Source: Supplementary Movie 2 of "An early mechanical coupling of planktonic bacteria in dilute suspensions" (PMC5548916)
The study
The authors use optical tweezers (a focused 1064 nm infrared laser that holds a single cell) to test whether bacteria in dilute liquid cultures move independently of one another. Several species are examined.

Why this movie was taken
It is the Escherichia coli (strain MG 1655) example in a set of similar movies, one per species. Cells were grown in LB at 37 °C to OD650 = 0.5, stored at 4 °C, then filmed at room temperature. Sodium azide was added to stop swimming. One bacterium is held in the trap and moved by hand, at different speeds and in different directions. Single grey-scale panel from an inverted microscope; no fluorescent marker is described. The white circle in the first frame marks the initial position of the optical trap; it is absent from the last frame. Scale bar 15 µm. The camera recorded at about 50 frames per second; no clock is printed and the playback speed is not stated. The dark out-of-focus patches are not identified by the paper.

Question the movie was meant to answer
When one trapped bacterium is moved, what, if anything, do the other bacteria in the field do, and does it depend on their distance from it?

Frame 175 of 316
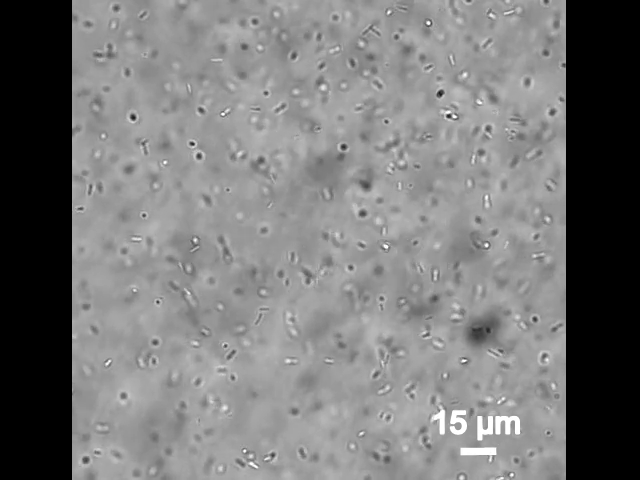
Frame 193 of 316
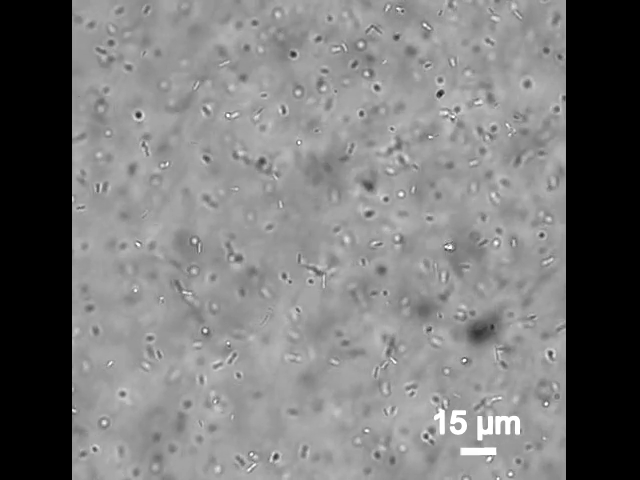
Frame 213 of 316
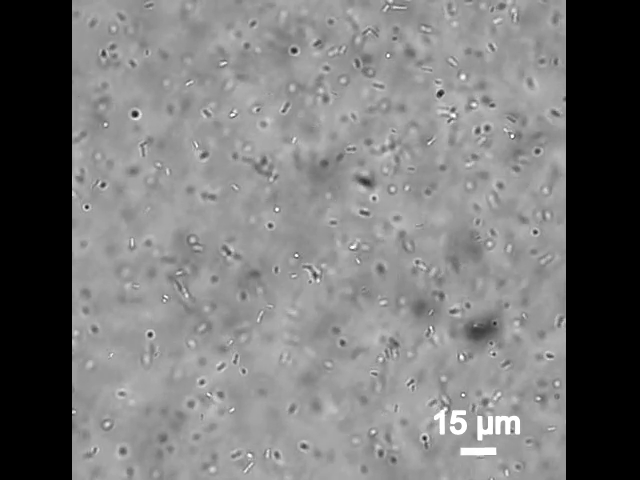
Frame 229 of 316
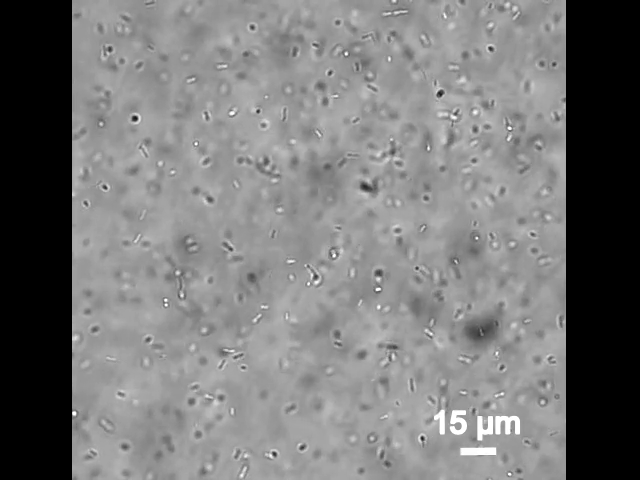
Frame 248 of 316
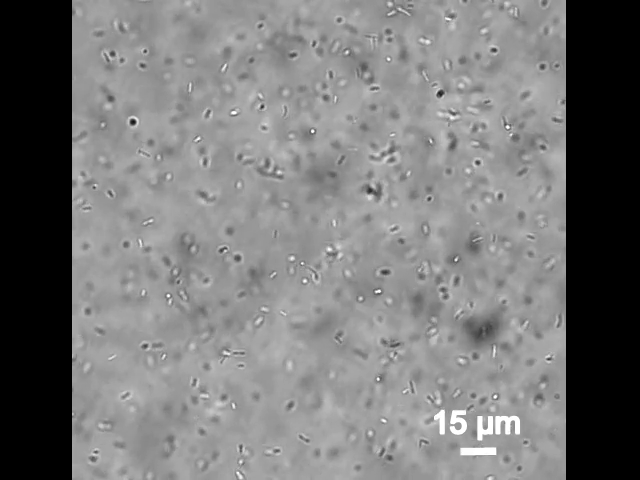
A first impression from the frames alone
Bacteria that do not touch the trapped load rock in step with it, and their motion turns when the pull direction turns. Seen in frames: free rods go out, return and go out again with each stroke, typically 3–6 µm within 12 µm and 2–4 µm near 20 µm. When a new load is pulled across the old line (from about 223), the neighbours' motion turns to match. Fixed specks do not move, so this is not stage motion. Established: a body moved through water at low Reynolds number drags fluid, with a slow roughly 1/distance fall-off. Inference: drag by a clump about 3 µm wide roughly accounts for the size and fall-off, so the movie shows mechanical dependence but not its material. Soft extracellular polymer could add to it.

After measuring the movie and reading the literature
Free bacteria rock with the moving trapped load
When a laser-held bacterium (soon a small clump) is swept back and forth, 61 of 63 tracked free E. coli within 40 µm of its path rock in step with it, by no more than water dragged by a load of that size would give, but this movie cannot tell water from a weak elastic mesh.

What could not be settled comes first. On tracked cells, water drag and an elastic medium bonded to the load fit equally well (residuals 0.78 against 0.77 µm and 0.66 against 0.67 µm). There is no cell-free or unloaded control. The material between the cells is therefore untested.

The observation is solid. The trap swings about 60 µm as a sinusoid, first horizontally, then vertically. Of free cells tracked beside the middle of its path and within 40 µm, 33 of 33 rock in step in the horizontal part and 28 of 30 in the vertical part (25% expected for the phase criterion by chance). Almost all move mainly along the trap's axis, so the motion turns when the pull turns. At 70-130 µm the counts fall to 27 of 42 and 14 of 34. Window maps give 4.8-4.9 µm at 6-12 µm and about 3.3 µm at 18-24 µm. Fixed specks stay still and a time-shifted model finds nothing.

How much does stirred water explain? A point-force flow centred on the trap follows neighbour velocity with no lag (correlation 0.87 and 0.84). The load radius it needs is about 1.4 µm by windows and 1.1-1.25 µm by individual cells. The visible load grows from 2.6 to 4.8 µm across, and the needed radius lies below the visible radius in 6 of 6 segments. So the size of the response requires no linking material. Neighbours show no recoil in a short pause, a weak test. Against this reading: the fitted radius rises with distance, the few cells tracked nearest the path move less than predicted (N = 4 and 2), and correlation across single cells is moderate, 0.60 and 0.49.

Coherent motion appears in 3 of 3 other movies opened, but their traps were not tracked.

The motion is the source paper's headline, attributed to an extracellular network. It sets simple hydrodynamics aside using pairs driven ±3 µm, and a referee questioned this. The held control bead still shows a small peak at the drive frequency. This movie uses about ±30 µm and a clump, and the Methods admit reach grows when several cells are trapped. The authors' pair data, however, are larger than one cell body's drag should give, so their wider claim stands outside this test.

Verdict: observation confirmed; interpretation partly supported, since drag is sufficient in size but not shown to be the sole cause. A matched bead swept ±30 µm among free tracers in clean medium would decide.

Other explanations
1. Viscoelastic extracellular network as main cause (authors' reading), about 20%. For: elastic spatial model fits tracked cells equally well; pair coupling in the paper grows with culture. Against: response does not exceed visible-load drag in 6 of 6 segments; paper's B. subtilis G'' equals medium and G' is much smaller.
2. Water drag plus a minor elastic part, about 30% (overlaps the main reading). Not excluded; the rise of fitted radius with distance would allow it, as would window averaging and depth.
3. Stage or chamber motion, under 1%: fixed specks still.
4. Laser heating or optical pull, about 3%, untested; would not be expected to give a field of this shape at 40-60 µm.
5. Direct strands to a few neighbours, about 10% locally: joined cells visible at 256-266.

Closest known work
Nearest and the only paper opened: PMC5548916 (source). Same observation. Left as new: a measured field, in-step counts, and a load-size comparison for this one movie.
Search abstracts only, not opened: PMC6418258 (driven motion in water moves untouched particles by flow; designed rotors), PMC9440072 (trap-driven strain mapped in polymer fluids), PMC4901545 (many-bead response to one oscillated bead), PMC9966259 (eDNA-linked aggregates in dilute B. subtilis).
Point-force flow is textbook knowledge. The searches returned no hydrodynamic reanalysis of these movies, which is not proof that none exists.

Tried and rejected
Trap peak-finding failed on the black border, redone. Apparent halving after clump loss rejected: the window includes frames after the trap stopped. Slow strokes without drift term gave inconsistent radii 0.45, 1.66, 1.28; with drift 0.72, 1.31, 1.70, wide intervals. Elastic against viscous model on tracked cells: undecided. My earlier load width of about 3 µm by eye was too small for the fast strokes; measured 4.0-4.6 µm including halo. V. ruber period scan hit its limit.

